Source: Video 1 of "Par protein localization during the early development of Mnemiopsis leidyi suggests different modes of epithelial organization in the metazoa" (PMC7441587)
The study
The authors use antibodies on fixed embryos and fluorescently tagged proteins in living ones to find where the cell-polarity proteins Par-6 and Par-1 sit within cells during development of this comb jelly.

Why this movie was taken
It is the live-imaging companion to the Par-1 antibody staining. mRNA encoding M. leidyi Par-1 fused to mCherry was injected into the uncleaved egg; the translated protein becomes visible about 4 h later. One living gastrula-stage embryo is filmed, otherwise untreated, on a confocal microscope with a 40x objective. Red is Par-1-mCherry; grey is the transmitted-light (DIC) image showing embryo and cell outlines. Single panel. The printed clock runs from 0:00:00 to 0:02:27 (about 2.5 min); the frame interval is not stated. Scale bar 10 µm. A colour bar labelled Time sits at lower right; its use is not explained. The embryo's orientation is not stated.

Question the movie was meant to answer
How is Par-1-mCherry distributed within the cells of a living gastrula, and does that distribution change over a couple of minutes?

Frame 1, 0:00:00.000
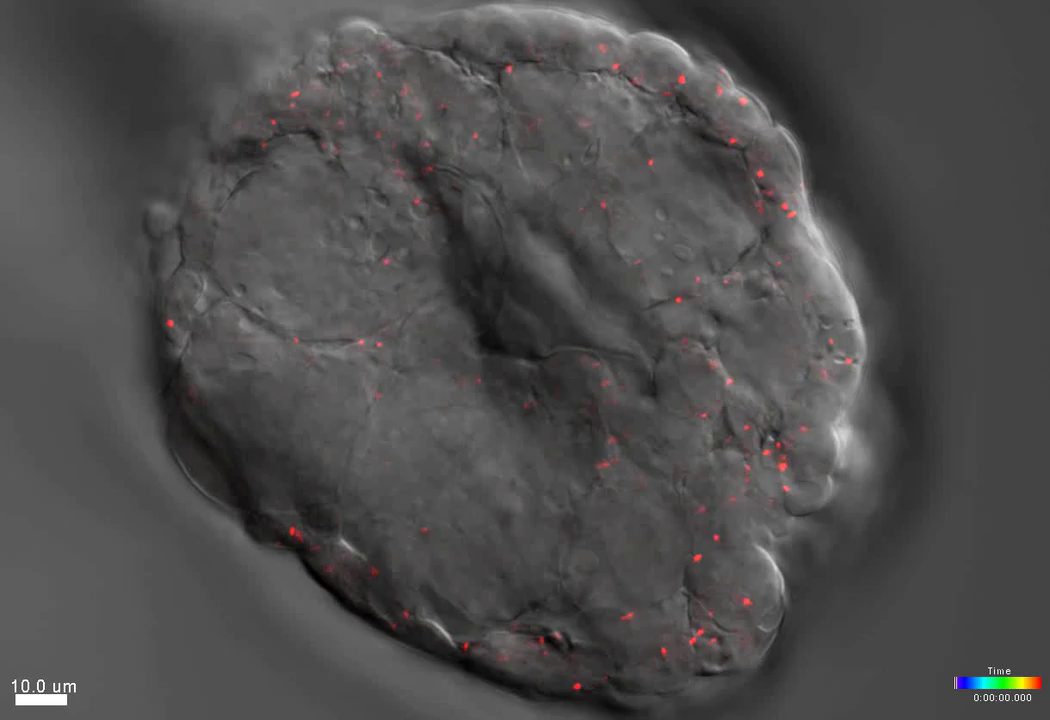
This *Mnemiopsis* gastrula is building its first tissue layers: in ctenophores, small micromere-derived cells spread over large yolky macromeres, and the outer cells become an epithelium. Here small cells form a bumpy rim around much larger, smooth-filled cells, some about 40 µm or more across, which I take to be macromere descendants. A deep cleft runs between them, but without a known orientation I can't call it the blastopore.

Par-1 is a serine/threonine kinase. In bilaterian and cnidarian epithelia it occupies the basolateral cortex, kept off the apical side when aPKC, the partner of Par-6, phosphorylates it. The movie asks whether Par-1 behaves this way here, and whether its position is stable over minutes.

At this moment, Par-1-mCherry does not trace continuous lateral membranes. It sits in discrete spots of roughly 1 µm, most numerous in the small rim cells and sparse in the large ones. Some spots lie against cell boundaries, but others appear to be within the cytoplasm, and no consistent apical or basal side stands out. The spots could be protein assemblies or vesicle-bound Par-1. They could also be overexpression aggregates, or mCherry persisting in lysosomes. A single optical section cannot separate these; how the spots move may help.

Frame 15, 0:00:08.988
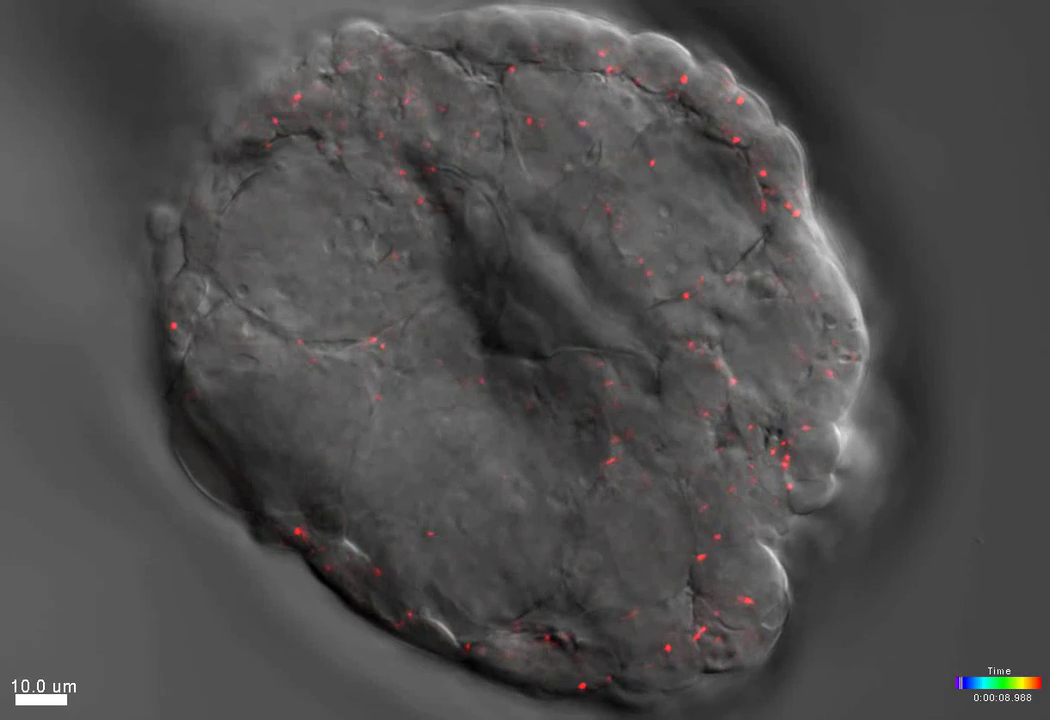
Par-1-mCherry stays in discrete spots over these 9 s, and no continuous cortical or basolateral band forms. Most spots in the small rim cells keep their places relative to neighbouring spots and cell borders, shifting only with the whole embryo by under 1 µm. They are probably confined or tethered, or simply too large to diffuse far through crowded cytoplasm in this time.

A minority behave differently. Along the border beneath the large rounded cell beside the cleft, one spot closes on its neighbour from about 3.5 to 2.2 µm, all of it in the last 6 s (roughly 0.2 µm/s). That could be slow transport, jostling by cytoplasm, or diffusion, so two short steps do not identify a motor. In the large cells across the cleft, two faint spots brighten while another dims. Seconds are too short for new synthesis to be likely, so movement through the thin optical section is the simpler explanation.

The cells neither divide nor visibly change shape, so tissue movement does not explain these individual differences.

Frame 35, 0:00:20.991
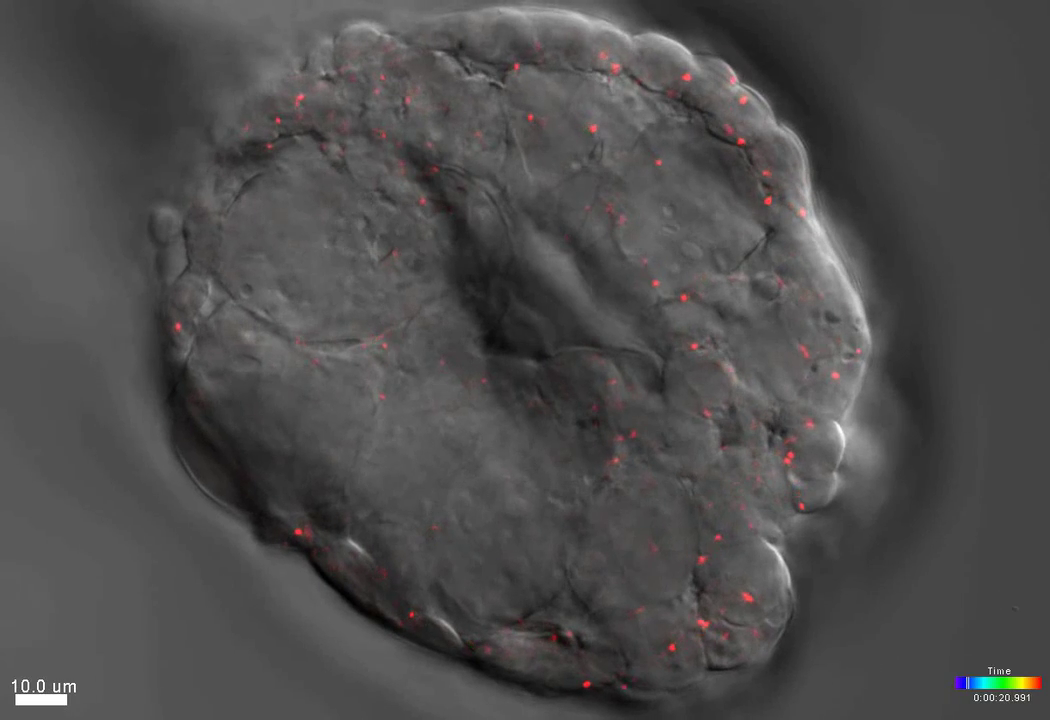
Par-1-mCherry stays in discrete spots, and the 12 s still bring no continuous basolateral band. Most rim spots keep their places after allowing for the embryo's drift of about 1 µm, so confinement remains the best reading for them.

The clearest mover lies at the edge of the large cell across the cleft. It holds its place for 6 s, then shifts about 2 µm along the cell margin within the next 6 s, away from one neighbour (gap about 3 to nearly 5 µm) and toward another. So brief a run, at about 0.3 µm/s, could be a burst of transport or cytoplasmic flow, but jostling or diffusion would also do, and no cytoskeletal track is visible.

Other spots change abruptly: one between rim and large cell brightens within about 3 s, while another among the inner small cells vanishes equally fast. Oval inclusions in the large cell also come into view, so a small focal shift probably contributes. Beneath the rounded cell, the approaching pair stays about 2 µm apart until one member fades to a smear in the last 3 s; its loss from the plane is as plausible as fusion.

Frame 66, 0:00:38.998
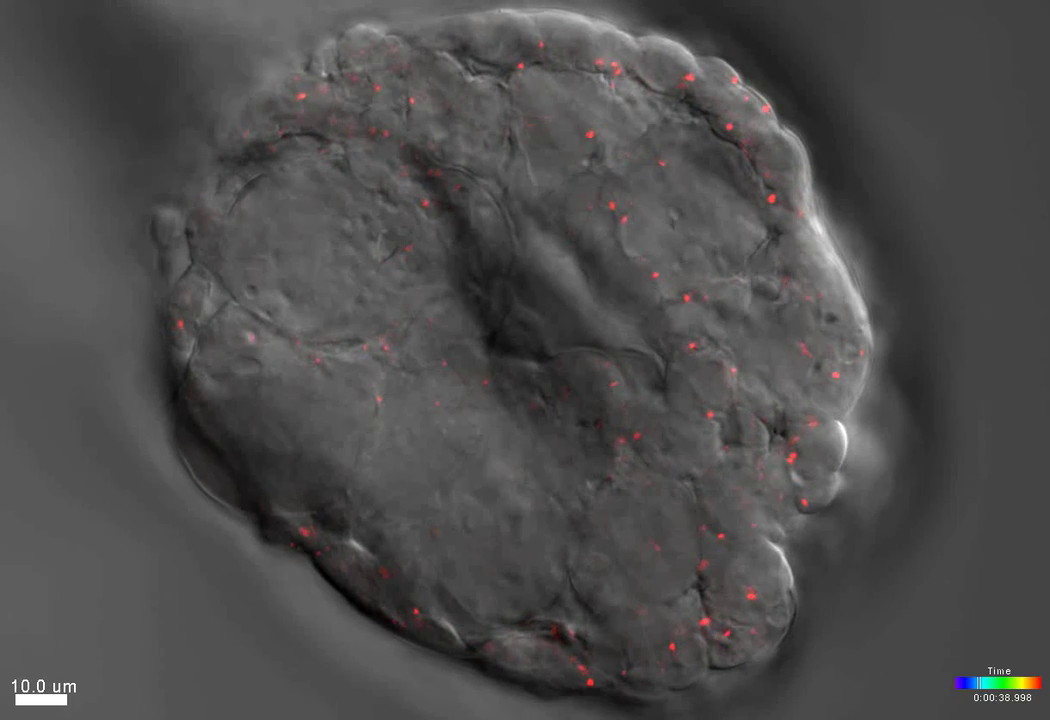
Par-1-mCherry remains a population of mostly confined spots plus a few mobile ones, still with no continuous basolateral band. Persistent examples in the rim and large cells stay within about 1 µm of their positions.

The clearest new movement is in an outer rim cell. After staying put until 0:24, a bright spot shifts about 4.5 µm toward the cell's outer side in 12 s (nearly 0.4 µm/s), in successive steps in one direction, then stops. A dimmer spot remains at the starting place, and another appears farther out and converges on the mover. Motor transport, or flow, of one member of a group followed by joining would fit, but mistaken identity remains possible. The earlier mover at the large cell's edge goes the other way: it wanders back about 1.7 µm, most of the way to where its run began. That favours back-and-forth movement within a small zone over one-way transport.

Changes in brightness need not mean Par-1 assembly or loss. Two blurs in the large cell sharpen without changing their spacing, as expected for spots entering focus, while neighbouring rim spots fade. The cells neither divide nor rearrange.

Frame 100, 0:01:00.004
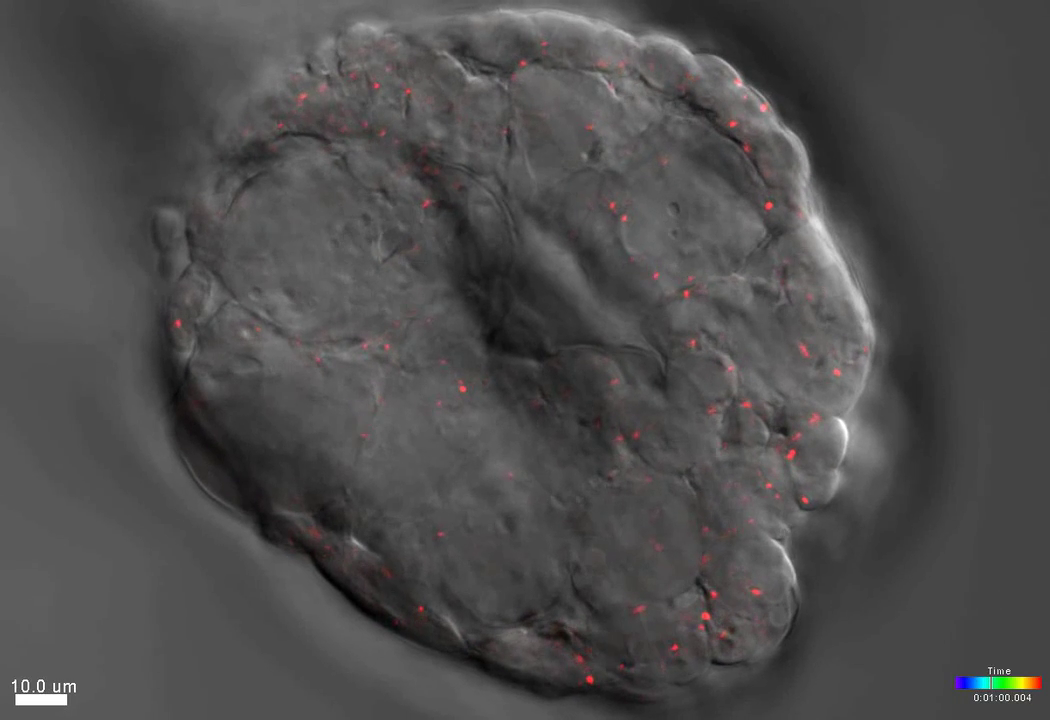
Most Par-1-mCherry remains confined over these 21 s, and this interval offers little new support for long directed transport. In the large cell across the cleft, a pair of spots near its edge keeps a spacing of about 3.5 µm. Nearby, a spot below the rim creeps roughly 1.5 µm toward it, mostly within the first 12 s, while a bright rim spot shifts a similar distance inward. Their opposite movements exclude simple embryo drift, but slow diffusion or cytoplasmic jostling could explain both.

Abrupt appearances are commoner than traceable runs. A bright spot emerges within the last 6 s in the yolky cell beside the cleft, and another among the inner small cells appears, smears and sharpens again. Entry into the optical section is likelier than assembly from diffuse protein.

An elongated signal near the outer edge keeps its orientation throughout, so it is probably a tubule or a cluster of spots rather than motion blur. No continuous basolateral band forms, and the cells neither divide nor rearrange.

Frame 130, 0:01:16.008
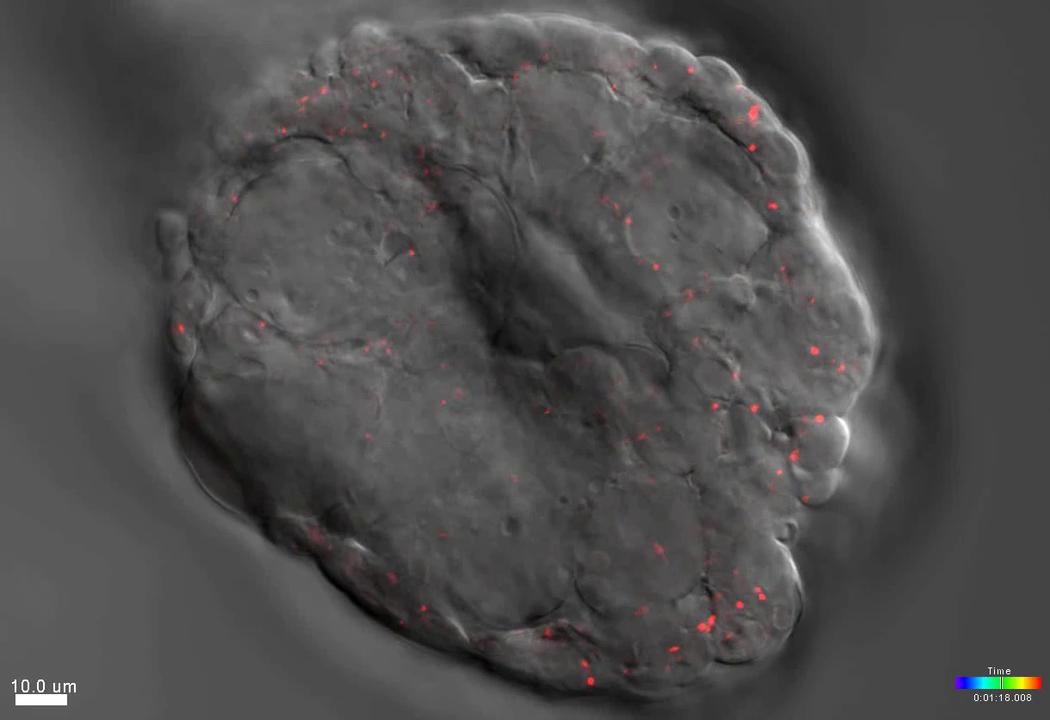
Par-1-mCherry still forms spots rather than a continuous basolateral band, but some now gather. Over these 18 s (the printed clock reads 1:18), the outer-rim spot that had run outward moves about 3 µm back inward, approaching a second spot that had been nearly 7 µm away. It ends as a cluster about 3.5 µm long, with other spots coming up around it. The second spot shifts only about 1 µm, stops some 2.5 µm short and fades there, so this is partial convergence plus appearance in focus rather than a demonstrated fusion. At the base of the bulging cell past the notch, a spot that flares at 1:15 is, if it is the same one, touching its neighbours about 2.6 µm away by 1:18.

In the bulging cell itself, a single elongated signal resolves into two spots about 1.5 µm apart. That suggests some signals are close groups that separate or reorient, without proving fission. The elongated signal near the outer edge brightens and becomes compact, so my rigid-tubule reading weakens; a changing cluster fits better.

The bright spot in the yolky cell fades over about 9 s from 1:03, supporting passage through the focal plane. Many other spots stay confined, and no cell divides.

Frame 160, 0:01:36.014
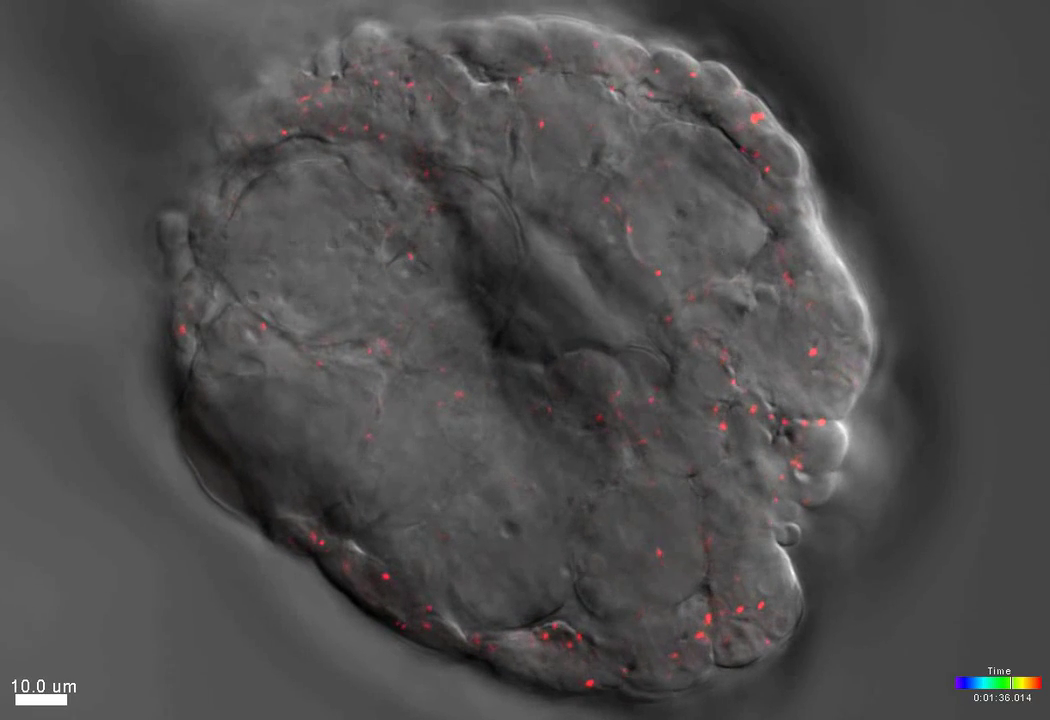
Par-1-mCherry gathers into a row of spots along the side of the small rounded cell protruding from the rim, where one bright spot with a faint trail becomes about four over 10 µm by 1:36. The row runs inward from the embryo's surface, along the lateral contact with the neighbouring larger cell and on past the small cell's inner end. The row builds mainly in the last 9 s while the brightest member stays put. Vesicles or assemblies lined up at a membrane or on a cytoskeletal track would fit, as would the border tilting into focus. It remains a broken line, not a continuous basolateral band.

The cluster in the outer rim holds together for 18 s. It stays elongated, about 4 µm, until 1:27, then shortens to under 3 µm and turns to a new axis, so a tight, reorienting group of vesicles or an aggregate is likely.

At the edge of the large cell across the cleft, one spot dims for about 6 s and returns almost in place, favouring focal passage over disassembly. In the cell above, a spot appears about 10 µm from another that soon fades; because they briefly coexist, this was not one spot moving. No cell divides.

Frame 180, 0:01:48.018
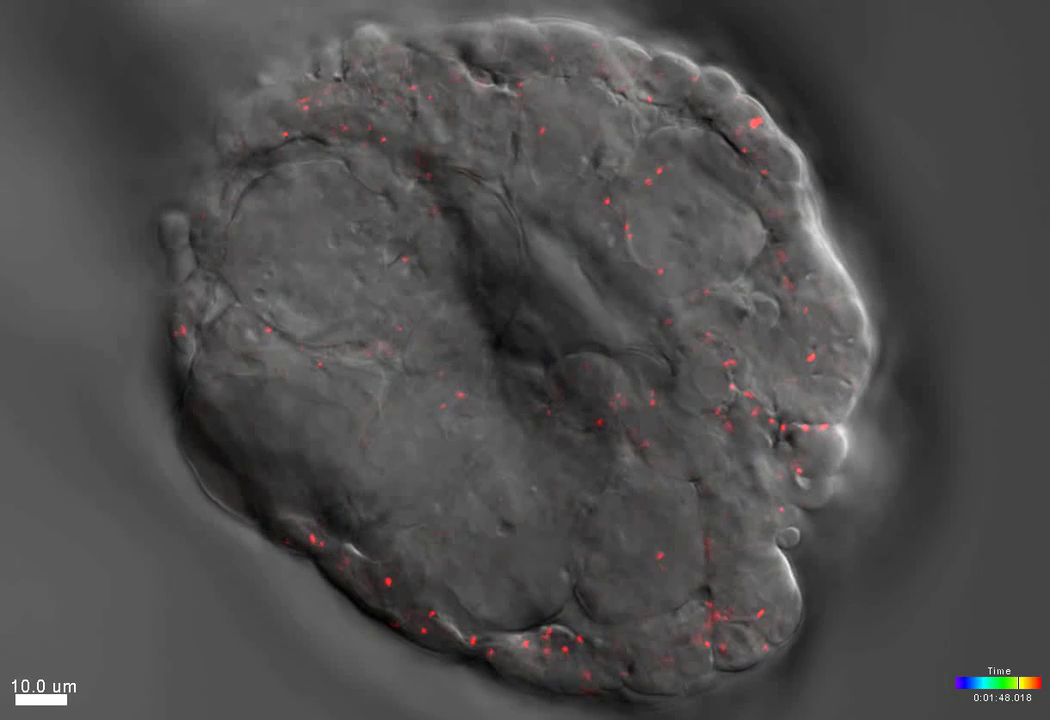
Par-1-mCherry spots are now easier to place along cell margins, but they remain separate. The row on the lateral border of the small protruding cell keeps its members and approximate spacing for all 12 s, which strengthens the case that they are held at a membrane or track, though the plane may simply be staying on that border.

Around the large cell across the cleft, two spots about 3 µm apart come up on the previously faint upper margin. They appear within about 3 s, one first as a smear that sharpens, so focal entry is likely. An elongated signal farther along that margin resolves into two spots about 2 µm apart. The cell's interior stays almost empty. Ctenophore eggs have a thin yolk-poor ectoplasm around yolky endoplasm, so yolk may be confining the spots to the periphery without true cortical binding.

In the bulging cell past the notch, several spots regroup and a faint streak links two of them, perhaps a moving vesicle or a tubule. The outer-rim cluster persists, and no cell divides.

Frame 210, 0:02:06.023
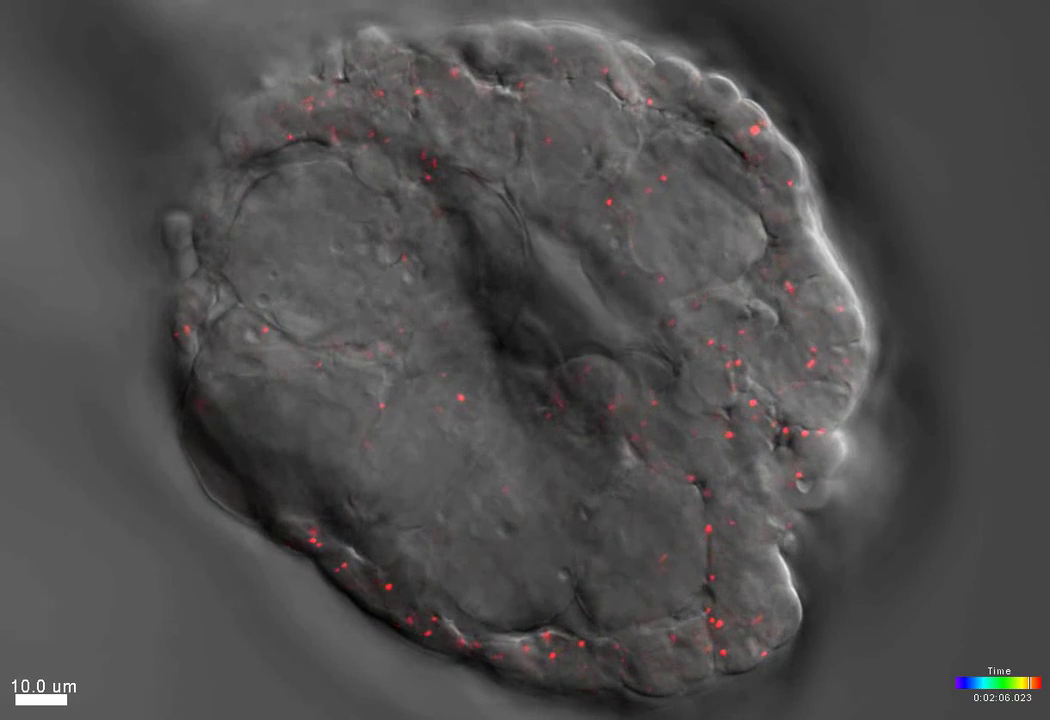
Par-1-mCherry now picks out the lateral border between the large yolky cell and the bulging cell past the notch, but still as separate spots. A faint smear there condenses into a bright spot within about 6-9 s and a second joins it shortly after, while the border itself becomes sharper, so focal entry explains their appearance. Over the last 6 s the gap between them grows from about 7.5 to 9.6 µm, mainly because the brighter one slides along the border in successive steps while its partner stays put. That relative motion, about 0.35 µm/s, excludes embryo drift and suggests cortical flow or transport on a track, though diffusion along the margin is possible.

In the bulging cell, the streak breaks up and its outer spot fades, leaving compact spots near the border, so a lasting tubule is unlikely. In the row on the protruding cell's lateral border, the two middle spots keep their spacing of about 4 µm while both end spots dim, which supports tethering for the middle pair. Across the cleft, several margin spots around the large cell dim, probably leaving focus. No cell divides.

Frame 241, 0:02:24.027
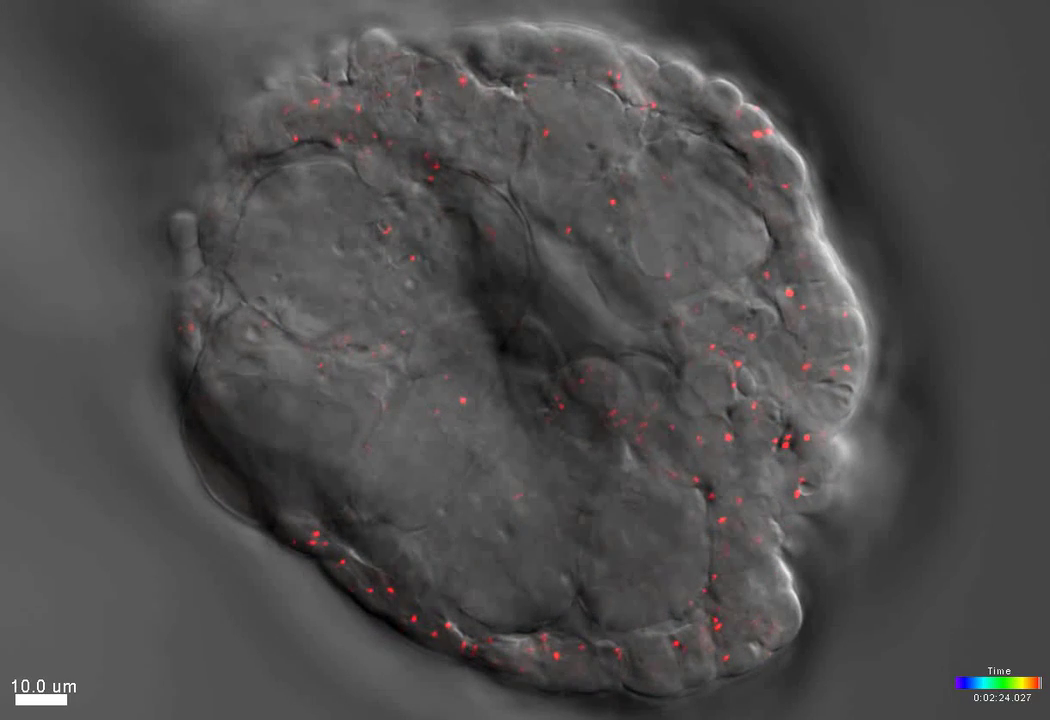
Par-1-mCherry remains in separate spots to 2:24, and its hold on cell margins now looks temporary for some of them. On the lateral border of the large yolky cell, the bright spot leaves the border within about 6 s, moving some 2 µm into the bulging cell and then smearing. A spot sharpens near there in the last 3 s, while its former partner barely moves. This weakens cortical flow, which should have kept it on the border; vesicle movement through cytoplasm fits better, with defocus adding the blur.

Along the protruding cell's lateral border, the two middle spots keep their 4 µm spacing while the outermost fades. At the inner end a bright spot appears at 2:09 and, if it is one spot, jumps about 2.4 µm outward in each of the next two 3 s steps before fading. At about 0.8 µm/s beside nearly stationary neighbours, motor transport is plausible.

The outer-rim cluster stays compact until a second spot comes up about 2 µm beside it in the last few seconds; the cluster itself does not dim, so this looks like an arrival or focal entry rather than splitting. In the large rounded cell beside the cleft, a small curved signal appears in the last 6 s, perhaps Par-1 around a vesicle. No continuous basolateral band forms, and no cell divides.

